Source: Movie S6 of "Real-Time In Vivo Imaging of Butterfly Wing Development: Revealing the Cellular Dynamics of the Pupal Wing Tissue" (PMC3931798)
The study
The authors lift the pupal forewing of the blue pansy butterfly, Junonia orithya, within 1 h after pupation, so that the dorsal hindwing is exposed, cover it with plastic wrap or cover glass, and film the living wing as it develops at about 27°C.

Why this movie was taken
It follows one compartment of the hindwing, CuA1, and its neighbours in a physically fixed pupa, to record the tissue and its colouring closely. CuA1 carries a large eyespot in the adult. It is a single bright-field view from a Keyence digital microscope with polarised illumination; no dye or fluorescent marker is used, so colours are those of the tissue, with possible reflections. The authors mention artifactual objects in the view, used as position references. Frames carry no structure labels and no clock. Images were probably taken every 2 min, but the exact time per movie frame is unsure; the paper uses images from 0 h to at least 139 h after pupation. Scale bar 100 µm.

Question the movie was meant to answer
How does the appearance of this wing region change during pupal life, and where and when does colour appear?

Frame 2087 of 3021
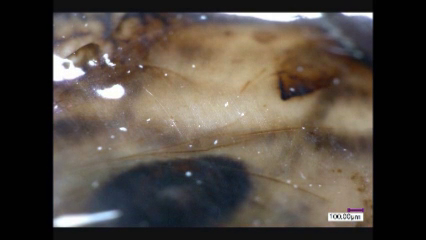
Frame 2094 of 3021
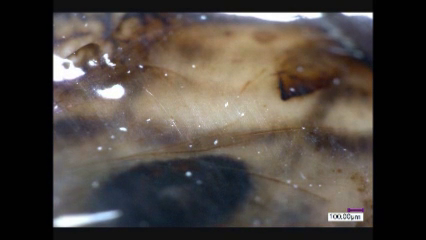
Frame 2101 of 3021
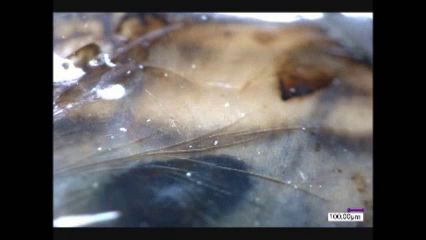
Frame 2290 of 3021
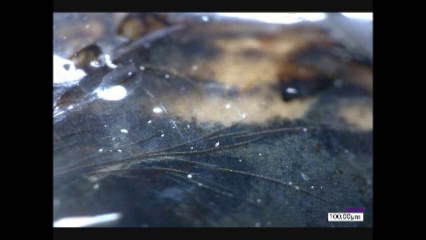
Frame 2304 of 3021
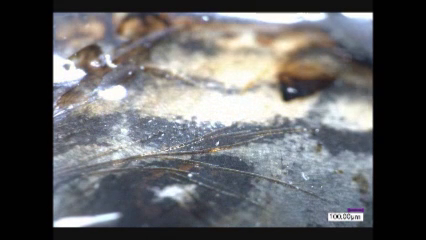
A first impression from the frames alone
Tissue around the eyespot goes pale, then uniformly dark, then pale again: a transient clearing rather than only melanin?. Seen: this tissue is pale to frame 2101, almost evenly dark blue-grey by 2156, and pale striated grey by 2304, while the cream band distal to the creases stays pale throughout. The notes attribute the darkening mainly to melanin made darker by wetness. An alternative (inference) is that living scale cells first scatter light; as their cytoplasm is lost or fluid fills the maturing scales, the layer clears and dark tissue behind shows through, until air makes it scatter again. That would make the apparent melanin burst largely a sign of scale-cell maturation or death. The resistance of the cream band would then need a different scale structure or pigment. The sudden wrinkling just beforehand may be linked through a fluid or oxygen change.

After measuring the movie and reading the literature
White eyespot centre darkens, then turns white again
In the two filmed blue pansy pupae that reached this stage, the future white centre of an eyespot went dark for hours along with its surroundings and then turned white abruptly, so part of the late darkening there is reversible and cannot be lasting black pigment in the white scales alone.

As a butterfly pupa nears emergence its wing darkens as melanin is laid down. The first reader asked whether darkening around the blue pansy's eyespot, followed by a return to grey, might be scales turning clear. No film here can test the mechanism: transmission, melanin content and cell viability were not measured, and the colour test I ran did not separate pigment from clearing.

The pale-dark-pale course is real, but its start was misread. The tissue darkens smoothly from about frame 2000 and has lost almost half its brightness by 2095 (178 to 99). It looks paler at 2101 because the whole scene, pupal cuticle included, jumps in brightness. The final whitening is genuine: 38,831 of 48,409 brightening pixels cross half-rise at one sampled frame, while cuticle and the dark triangle show no step. The cream band dims by about a quarter and then saturates.

The clearest cycle lies in the eyespot's white centre, and it appears in 2 of 2 movies that reach pigmentation. In Movie S6 it goes 167, 60, 81, 218 while the black ring stays dark. In Movie S1, under steady lighting, it goes 150, 42, 149; cream goes 162, 59, 150; basal black goes 132, 34, 39. Lasting pigment in white scales cannot give that recovery, and clearing alone cannot give lasting black. I therefore favour melanin in dark scales plus a reversible optical loss in pale ones, ended by air entry. Movie S2, where unpigmented wing whitens along a front, and moth scales that are transparent in oil make this plausible. It remains inference; cell death is untested.

Several measurements count against a simple version. Cream darkens strongly in only one of two movies. The S1 red-ring box recovers 7%, perhaps because it sits on a black edge. The S1 cuticle also dims and recovers by 32%, so the cover may contribute. After frame 2335 in S6, fixed boxes do not hold their recovery, though the field has moved. For the tissue the reader named, melanin is a large part: the matching S1 patch recovers only 38%.

The source paper discusses pigment only. Figures 9 and 10 stop before whitening; Figure 1 shows the bright end state. Figure 8 uses this movie only at 0 and 80 h, by its caption, and was not opened. The nearest paper opened, PMC6237780, describes black narrowing the white focus; what is left as new is the focus's recovery. The physics is ordinary.

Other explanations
1) Melanin only, made darker by wetness, then dried. For: black and background stay dark in S1; the darkening follows the colour pattern. Against as full account: focus recovery 0.99 and cream 0.88 in S1. It shares the wetting optics with the best explanation, so the line between them is partly one of emphasis. About 15%.
2) Camera or lighting. True for 2095-2101 and after 2335. Against for 2293-2305: cuticle and triangle show no step; against in S1: page constant. About 3%.
3) Haze, fluid or darkening of the overlying pupal cuticle or film, not the wing. For: the S1 cuticle box recovers 0.32. Against: basal black under the same cover barely changes (34 to 39), though an absorbing or hazy cover would itself show least over black. Not excluded; about 20% as main cause.
4) Dark layers beneath (ground scales, ventral wing) seen through clear white scales: part of the best explanation, not separately tested.
5) Scale-cell death as trigger: no test; about 15%.
6) Leakage or drying caused by surgery: likely for the S2 front. In S1 the whitening comes shortly before the animal leaves its place and gives adult-like colours, which favours a normal pre-eclosion event (1 of 1); S6 was not seen to eclose and later shifts in the field.

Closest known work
PMC6237780 (opened by keyword passages; its figures and videos not seen) is nearest: same group, twelve species, white stage, colouration stage and a pre-eclosion stage. For J. orithya it says the focal white is structural, emerges as early as the red ring and is narrowed by expanding black ("overpainting"). Same: species, method, sequence. What is left as new: the focus recovering its brightness after going dark, not mentioned in the passages read. Its films may show it.
PMC5899422 (opened): white moth scales virtually transparent in immersion oil; melanin absorbs in black ones. Same optics; adult, isolated scales, another species, no time course.
PMC8320941 (opened by passages): restates the five stages in Zizeeria maha; no clearing in passages read.
PMC10230327 (not opened, abstract only): transparent scales in an adult clearwing.
PMC3931798: the source, opened.

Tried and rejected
Colour paths (blue against red darkening) to separate melanin from clearing: paths differ between background, ring and focus, but early red pigment, camera processing and haze confound them; the test failed to decide. One gain to correct the 2101 jump: rejected, jump non-uniform. Fixed boxes after 2335: unreliable because of shift and lighting, values reported but not used. Wrinkling as cause: the creases and lighting jump fall in the same sampled interval, and the tissue was already darkening from about frame 2000, so wrinkling did not start it. Movie S4: no pigmentation. Nine literature searches found no report of transient clearing; they cover titles and abstracts of open papers only. The width of the focus before and after recovery was not measured, so the link to "overpainting" is a suggestion.

